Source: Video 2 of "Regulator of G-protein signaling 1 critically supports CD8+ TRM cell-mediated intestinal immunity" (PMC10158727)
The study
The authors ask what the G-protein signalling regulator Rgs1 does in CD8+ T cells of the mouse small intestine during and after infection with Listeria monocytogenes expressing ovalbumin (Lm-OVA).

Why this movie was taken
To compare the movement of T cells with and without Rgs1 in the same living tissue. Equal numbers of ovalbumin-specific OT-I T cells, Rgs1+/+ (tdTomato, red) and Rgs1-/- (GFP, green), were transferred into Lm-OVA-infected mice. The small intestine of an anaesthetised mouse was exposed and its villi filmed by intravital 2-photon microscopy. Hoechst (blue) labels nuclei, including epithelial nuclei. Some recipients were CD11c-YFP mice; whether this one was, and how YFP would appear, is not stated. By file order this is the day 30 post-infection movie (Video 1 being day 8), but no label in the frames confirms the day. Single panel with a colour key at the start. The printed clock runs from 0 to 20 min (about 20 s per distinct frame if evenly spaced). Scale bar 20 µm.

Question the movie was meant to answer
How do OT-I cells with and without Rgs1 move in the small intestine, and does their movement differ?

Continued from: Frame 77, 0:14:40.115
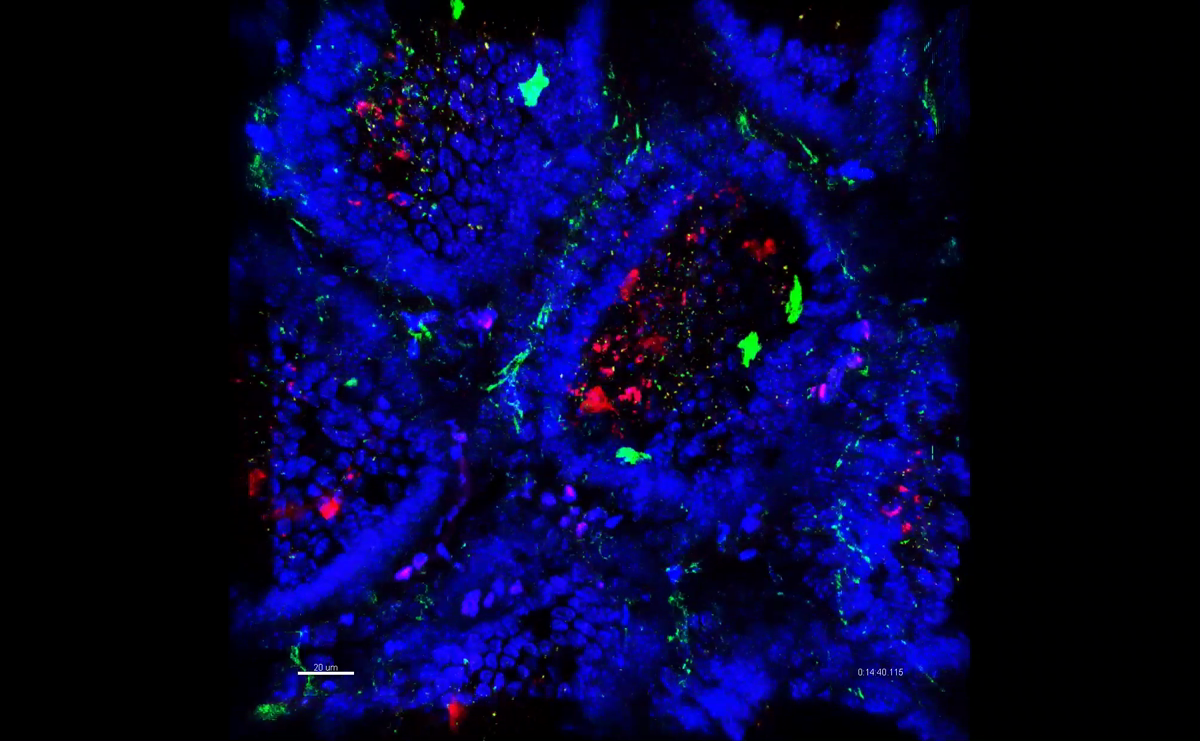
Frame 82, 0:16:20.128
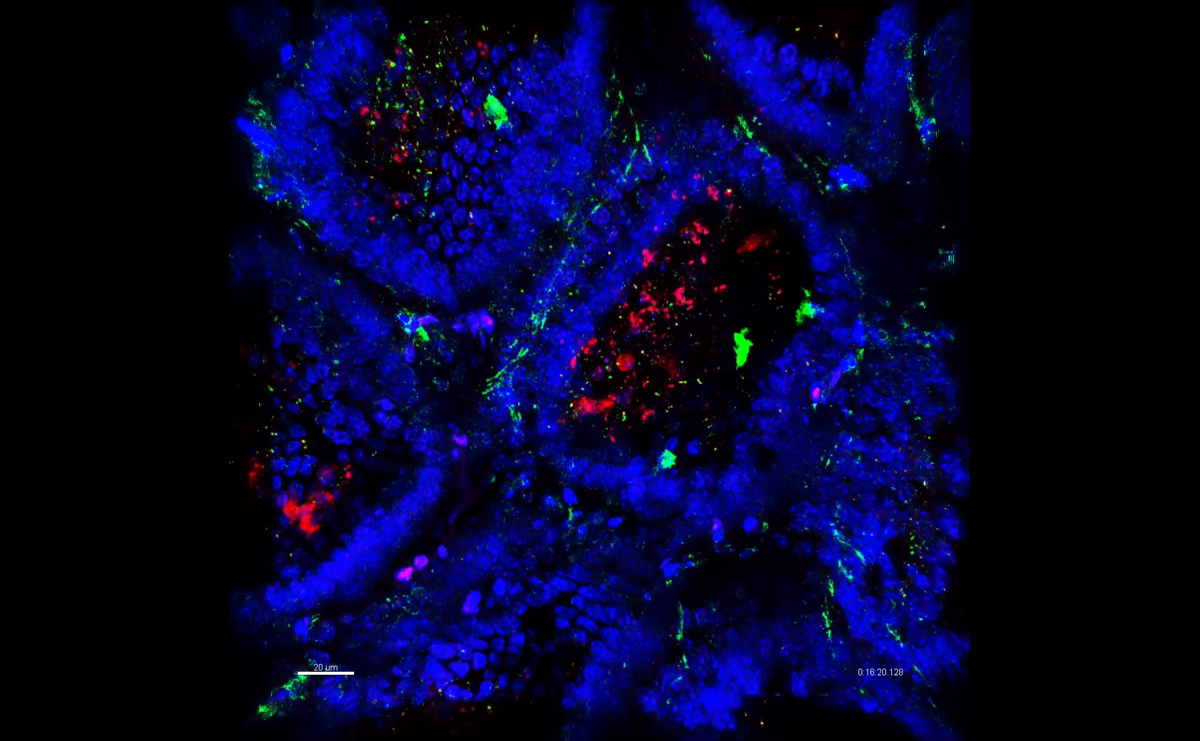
OT-I cells have resumed crawling in separate bouts, so the earlier lull was temporary. The Rgs1-/- cell in the upper-left villus accelerates toward that villus's nucleus-poor centre, covering about 17 µm, mostly in the final minute (near 13 µm/min). An Rgs1-/- cell at the lower border thins along the epithelial edge, advances roughly 12 µm, then compacts, as if its rear catches up. An Rgs1+/+ cell in the lower-left villus moves about 10 µm and spreads lobes, though a second cell may overlap it.

The border Rgs1-/- cell stops sliding, contracts and extends prongs among epithelial nuclei, possibly probing gaps between cells. This weakens my idea of the epithelium as a simple barrier, but depth overlap could mimic entry. The core Rgs1-/- cell and two Rgs1+/+ cells there mainly reshape in place.

Granules stay present in the core throughout, thinning at 16:00 and filling out again at 16:20 as its small nuclei fade, again suggesting changing depth. Rgs1-/- cells make the longest moves, but stalled cells of both genotypes still prevent a conclusion.

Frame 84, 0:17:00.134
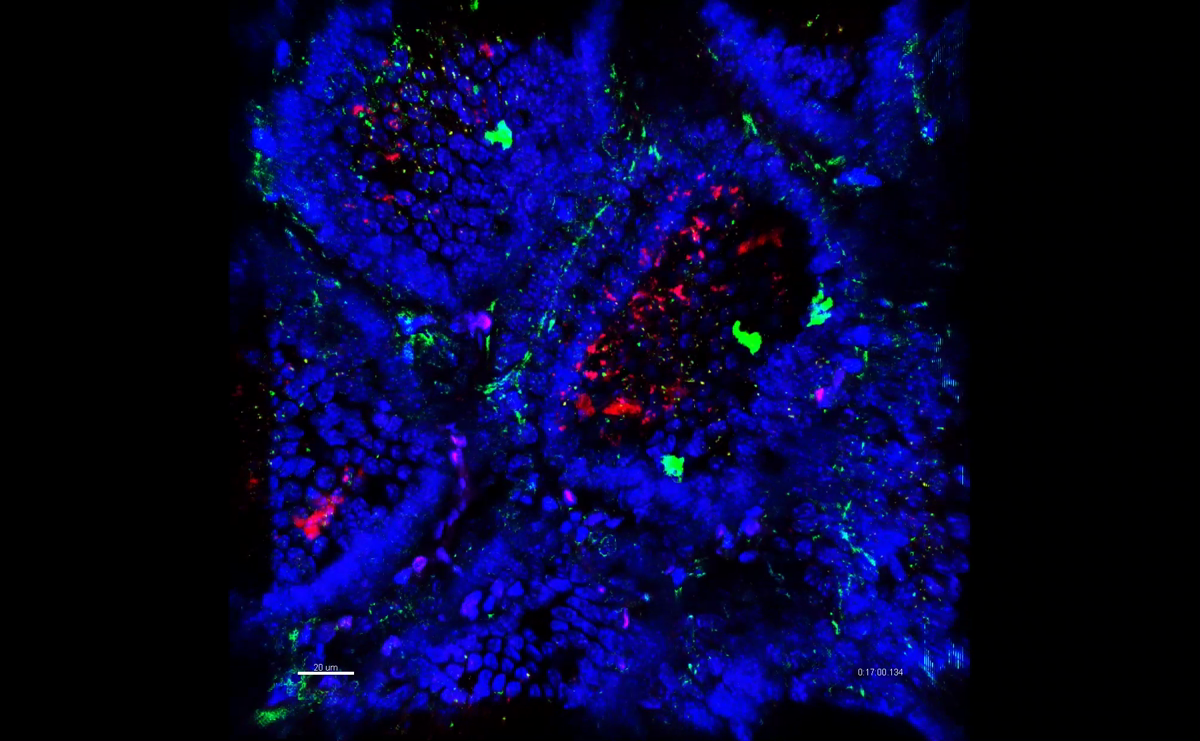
OT-I cells of both genotypes settle back toward probing, so the bouts just seen were short. The upper-left Rgs1-/- cell covers about 8 µm, mostly in the first 20 s, then rounds up and grows lobes, as if losing a single front. The lower-border Rgs1-/- cell stretches along the epithelium to about 13 µm and draws back within the next 20 s, probably because that protrusion failed to hold. The border Rgs1-/- cell moves about 5 µm further among epithelial nuclei, which favours penetration but does not prove it. An Rgs1+/+ cell in the lower-left villus stretches obliquely and advances a similar distance. In the core, one Rgs1+/+ body becomes two, through parting cells or changing depth.

Nuclei refill the core and the upper-left "nucleus-poor centre", so those labels depend on depth. A chain of nuclei between villi brightens in place, perhaps shed cells, and shows no crawling. Neither genotype is consistently faster here.

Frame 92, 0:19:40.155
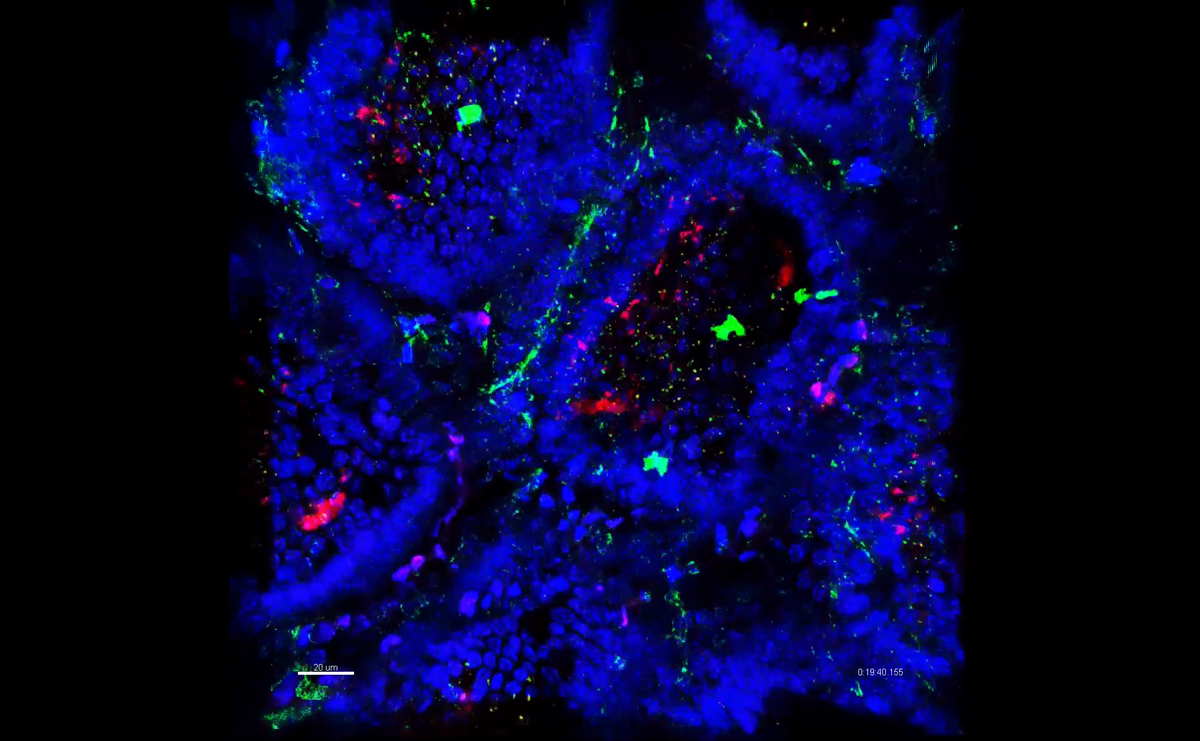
OT-I cells of both genotypes again mix brief crawls with probing. The longest run is now made by an Rgs1+/+ cell. Between about 17:40 and 19:20 it bends and stretches to roughly 20 µm along the epithelial edge, then its dim rear is drawn up to the front, for a net gain of about 17 µm in 100 s (near 10 µm/min) that ends close beside the border Rgs1-/- cell.

That Rgs1-/- cell straddles the epithelial edge. It splits into two lobes, rounds up, then stretches to about 15 µm with a thin waist, one lobe over nuclei and the other in the dark space. It is probably squeezing through a narrow gap, but extending, pulling back and re-extending suggests it hesitates.

The upper-left Rgs1-/- cell makes a roughly 10 µm move in 40 s, then rounds up, while the core and lower-border Rgs1-/- cells gain only about 5-7 µm with repeated branching. The two Rgs1+/+ bodies in the core rejoin within 20 s, favouring one stretched cell or overlap over parting cells.

Fast runs thus occur in both genotypes, as do stalls. With so few, interrupted tracks, a modest difference needs quantified tracking.

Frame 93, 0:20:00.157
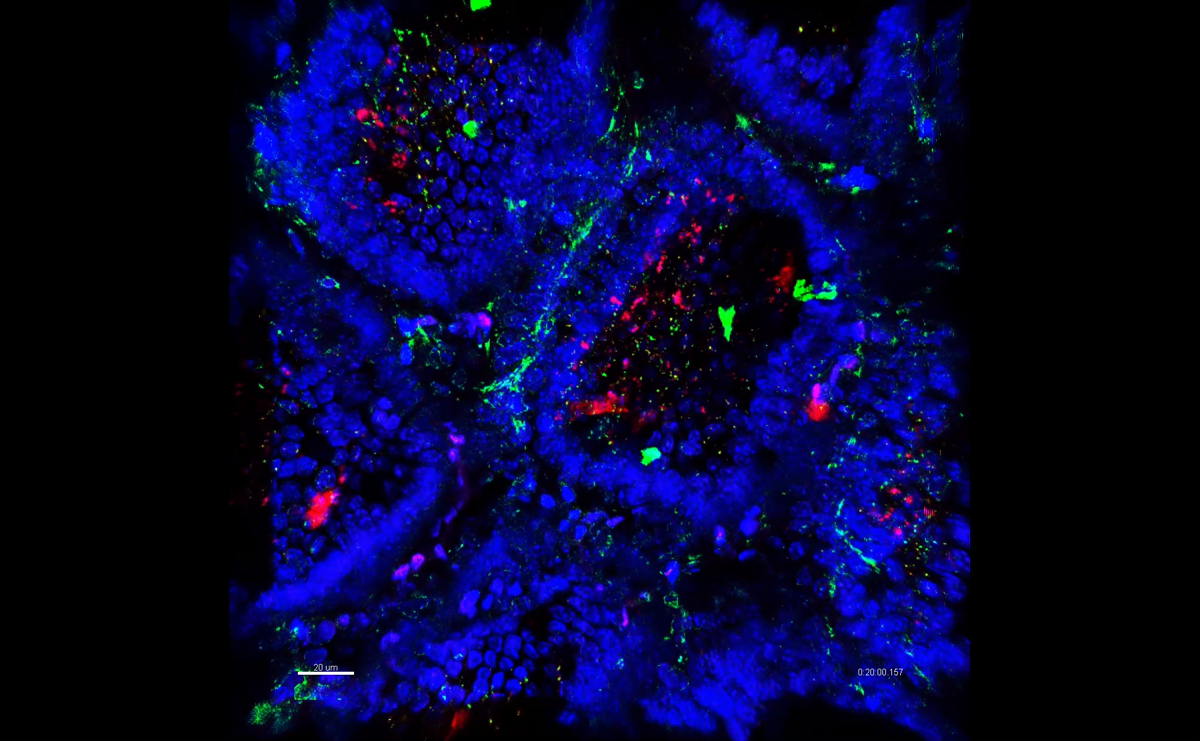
OT-I cells of both genotypes end the movie probing rather than travelling, the slow phase of the same stop-and-go cycle. The border Rgs1-/- cell still straddles the epithelial edge: its thin waist fills in and prongs spread from a body about 15 µm long. This fits renewed protrusion without a completed crossing, though depth overlap could also hide the waist. The core Rgs1-/- cell draws in its branches and stretches to about 12 µm with only about 2 µm net shift, possibly repolarising. The lower-border Rgs1-/- cell compacts and moves about 4 µm.

Two Rgs1+/+ cells reshape almost in place, while the one near the border cell dims. An Rgs1+/+ body brightens beside the epithelium and another appears at the bottom. The upper-left Rgs1-/- cell shrinks as surrounding nuclei sharpen, so depth probably contributes to these changes.

The final interval adds no genotype difference. Rgs1 is clearly not required for crawling or pausing here, but its effect on speed remains unresolved by eye.

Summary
OT-I T cells patrol the infected mouse's villi by stop-and-go amoeboid crawling. They polarise, run for a minute or two, then pause and send out short protrusions. Both genotypes do this while neighbouring nuclei mostly hold position. By 2:40 a pair of Rgs1+/+ bodies advances about 20 µm (7.5 µm/min) through the nucleus-poor space, probably a villus core, and an Rgs1-/- cell in another villus covers the same distance. An Rgs1-/- cell in the core pauses and stretches by 5:20, then covers 22-23 µm in 100 s, slowing by 7:00. Later Rgs1-/- runs near 12-13 µm/min end by 12:40 and 16:20, separated by a lull at 14:40. An Rgs1+/+ cell makes a comparable late run, about 17 µm in 100 s along the epithelial edge, ending near 19:20. From 16:20 to 20:00 one Rgs1-/- cell works at the epithelial border. Most cells end the movie probing.

Gαi-coupled chemokine receptors, adhesion and tissue crowding probably set this rhythm, and Rgs1 would shorten the receptor signal, but the movie shows none of these directly. Nuclei and T cells repeatedly come and go together, so changing depth cuts many tracks.

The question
The movie answers partly. It clearly shows that both genotypes crawl, pause and change shape, so Rgs1 is not needed for any of these. It shows no reliable difference in speed. Over the twelve best-followed track segments of each genotype, cells are displaced on average 4.7 µm per minute (Rgs1+/+) and 5.6 µm per minute (Rgs1-/-), and the segments overlap too widely to separate (p about 0.45). The single fastest run belongs to an Rgs1-/- cell (5:20-7:00), with other brisk ones at 11:20-12:40 and 15:20-16:20, which leaves room for slightly greater motility without Rgs1. Against this, Rgs1+/+ cells make moves of 17-20 µm before 7:00 and another of 17 µm near the end, and Rgs1-/- cells stall repeatedly. A few Rgs1-/- cells supply most of the runs, lost tracks could bias the comparison, and a modest difference would be missed in one field. Track speed, displacement and arrest need measuring across several mice.

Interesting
1. An Rgs1-/- cell straddles the epithelial edge from 16:20 to 20:00, narrowing to a waist and then spreading prongs among the nuclei. It may be trying to enter the epithelium. I am moderately sure of the position but not of entry. Thin optical sections with labelled basement membrane and E-cadherin, with or without CD103 blockade, would test this.

2. Small tdTomato-channel granules become numerous in villus cores from about 7-8 min and persist to the end, thinning only briefly when the imaged depth shifts. They also shine in the Hoechst channel, which the Rgs1+/+ cells in the core scarcely do. The companion movie shows similar granules in CD11c+ villus cores, with signal in a channel its key calls autofluorescence. They are probably autofluorescent material, perhaps inside lamina propria phagocytes, rather than pieces of T cells; their sudden rise most likely reflects depth. I am fairly confident that they are not T-cell slices, less so about which cells hold them. Imaging mice without transferred cells and staining phagocytes would settle it.

3. An Rgs1-/- cell stretches before its run by 7:00 and leaves roughly along that axis; another bout (11:20-12:40) and the late Rgs1+/+ run also stretch forward before the rear follows. Pauses may therefore be when direction is chosen. This rests on three runs, so confidence is low. F-actin or calcium reporters in both genotypes, with Gαi inhibited by pertussis toxin, could show whether receptor signalling sets the pause.

